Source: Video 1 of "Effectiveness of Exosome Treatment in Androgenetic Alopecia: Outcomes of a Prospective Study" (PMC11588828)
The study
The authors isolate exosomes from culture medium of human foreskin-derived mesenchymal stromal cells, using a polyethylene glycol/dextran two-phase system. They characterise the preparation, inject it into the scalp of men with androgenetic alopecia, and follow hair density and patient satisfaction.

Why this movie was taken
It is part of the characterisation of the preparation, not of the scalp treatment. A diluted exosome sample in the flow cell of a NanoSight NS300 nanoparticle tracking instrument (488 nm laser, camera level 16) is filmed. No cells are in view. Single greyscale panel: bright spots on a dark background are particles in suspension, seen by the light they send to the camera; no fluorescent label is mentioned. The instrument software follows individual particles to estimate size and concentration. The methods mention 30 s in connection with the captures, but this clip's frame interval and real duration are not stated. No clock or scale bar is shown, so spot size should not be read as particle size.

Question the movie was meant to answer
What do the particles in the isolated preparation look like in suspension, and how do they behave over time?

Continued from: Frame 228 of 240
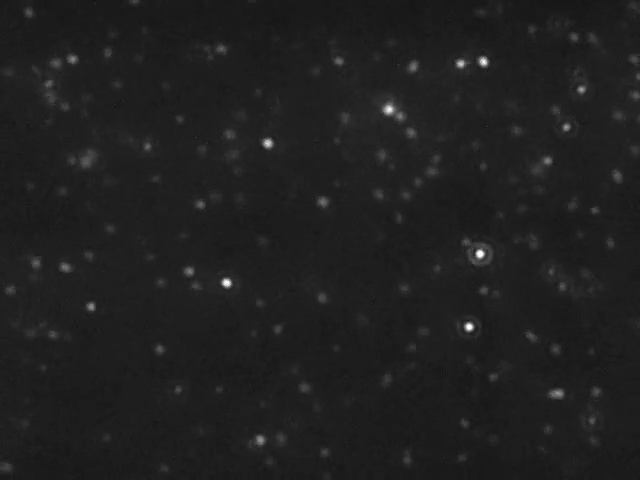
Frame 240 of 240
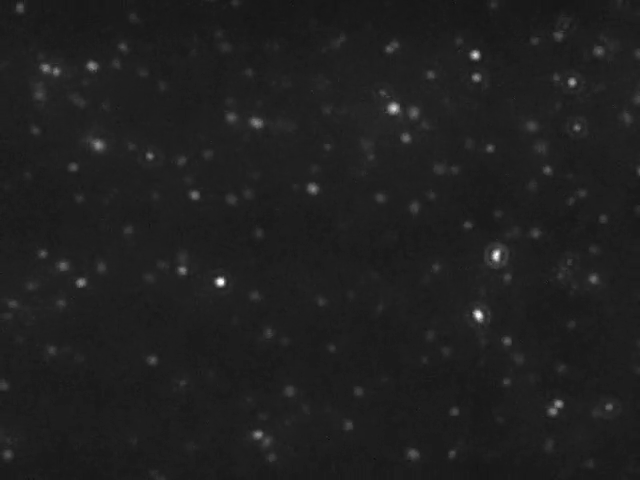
Brownian motion undoes most of the remaining close contacts, so the clip ends with the preparation still dispersed. The companion of the bright upper-middle particle opens a clear gap, as does the faint neighbour of the upper ringed right-hand particle, which weakens the case for binding in both. At the upper right, a bright particle's dimmer partner comes close to touching, swings beneath it and then parts, another pass without capture.

The lower-right pair reopens almost at once, ruling out fusion, then turns diagonal with a varying gap and ends nearly touching; a loose tether remains possible. A hazy patch at the left tightens into a brighter spot, probably through refocusing or overlap.

Both ringed particles brighten and elongate only at the very end, so motion during exposure is likelier than growth. Across the movie, reversible encounters outnumber lasting ones, as separate diffusing particles should behave, but scatter alone cannot establish how many are exosomes.

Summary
The preparation is a cell-free suspension of nanoparticles, probably including exosomes that the stromal cells released. These particles have no motor. Water molecules jostle them, and smaller particles diffuse faster, which lets the instrument infer size from motion [PMC3280380].

At frame 1 roughly a hundred or more separate particles scatter light, a few strongly and most weakly. By frames 15–58 they wander, reverse and move in opposing directions. Across the movie, mean squared displacement grows roughly in proportion to elapsed frames, about ninefold from 2 to 16 frames, as Brownian motion predicts. Beneath these steps the whole population creeps left by about 0.14 pixel per frame, near a twentieth of a typical single-frame step along one axis; slow flow or instrument drift could cause it. Particles also fade, sharpen or gain rings, probably as they change depth, and some ring changes come from neighbours passing across them (frames 53–58).

Encounters are mostly reversible. A far-right gathering forms by frame 64 and largely disperses by frame 97. An upper-right gathering forms by frame 148, thins by 158, and its core resolves by 169. At the upper left, partners are exchanged near frame 90, and the new pair separates by frame 133. A few contacts remain unsettled, including a lower-right pair nearly touching at frame 240. No growing clump appears, and no brightening requires fusion. Real elapsed time is unknown, so frame numbers are the only times.

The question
The movie answers the question partly. In suspension, the preparation looks like many discrete particles of very uneven scattering strength (frames 1, 58 and 240). Over time they behave as mostly independent diffusers with a weak shared leftward drift: headings differ and reverse (frames 15–58), overlaps reopen (frames 40, 58, 169 and 180), and both main gatherings disperse (frames 64–97 and 148–169). Resolved close pairs are no commoner than chance placement predicts, early or late. The suspension therefore stays dispersed throughout the clip.

The movie does not show what the particles are. Scatter cannot separate exosomes from protein aggregates or other nanoparticles [PMC12281464], nor from lipoproteins or residual polymer, and spot size is not particle size. Without a time interval and scale, diameter cannot be calculated from this clip, and stability beyond it is untested.

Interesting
1. A bright minority, including the ringed particle and its right-hand neighbour, appears to stay in view throughout while many fainter particles come and go. These could be larger vesicles, small aggregates or denser contaminants. The brightest particles diffuse little, if at all, more slowly than the rest (about 4.7 against 5.0–5.3 square pixels per frame, within error), so motion here does not show that they are much larger. Scattering rises so steeply with size that a small difference could suffice. Use longer tracks, tetraspanin labelling, electron microscopy and detergent lysis.

2. Some pairs linger while rotating, such as the upper-left pair (about frames 90–133) and the lower-right pair (about 133–169). Weak attraction is possible, perhaps from residual polymer or surface proteins, but chance proximity may suffice: resolved neighbours within about 20 pixels show almost no correlation in their steps, although fully overlapping pairs cannot be tested this way. Confidence in attraction is low. Compare pair lifetimes with simulated diffusion, across dilutions and after polymer removal.

3. The bright right-hand particle repeatedly brightens and elongates, then reverses (frames 82–97, 133–148 and 228–240). The fluctuation is clear. It could reflect a tumbling, non-spherical particle, but depth change, overlap or motion during exposure is likelier; the ringed particle also elongates at the end. Test with shorter exposures, depth-resolved tracking, and cryo-electron microscopy for particle shapes.

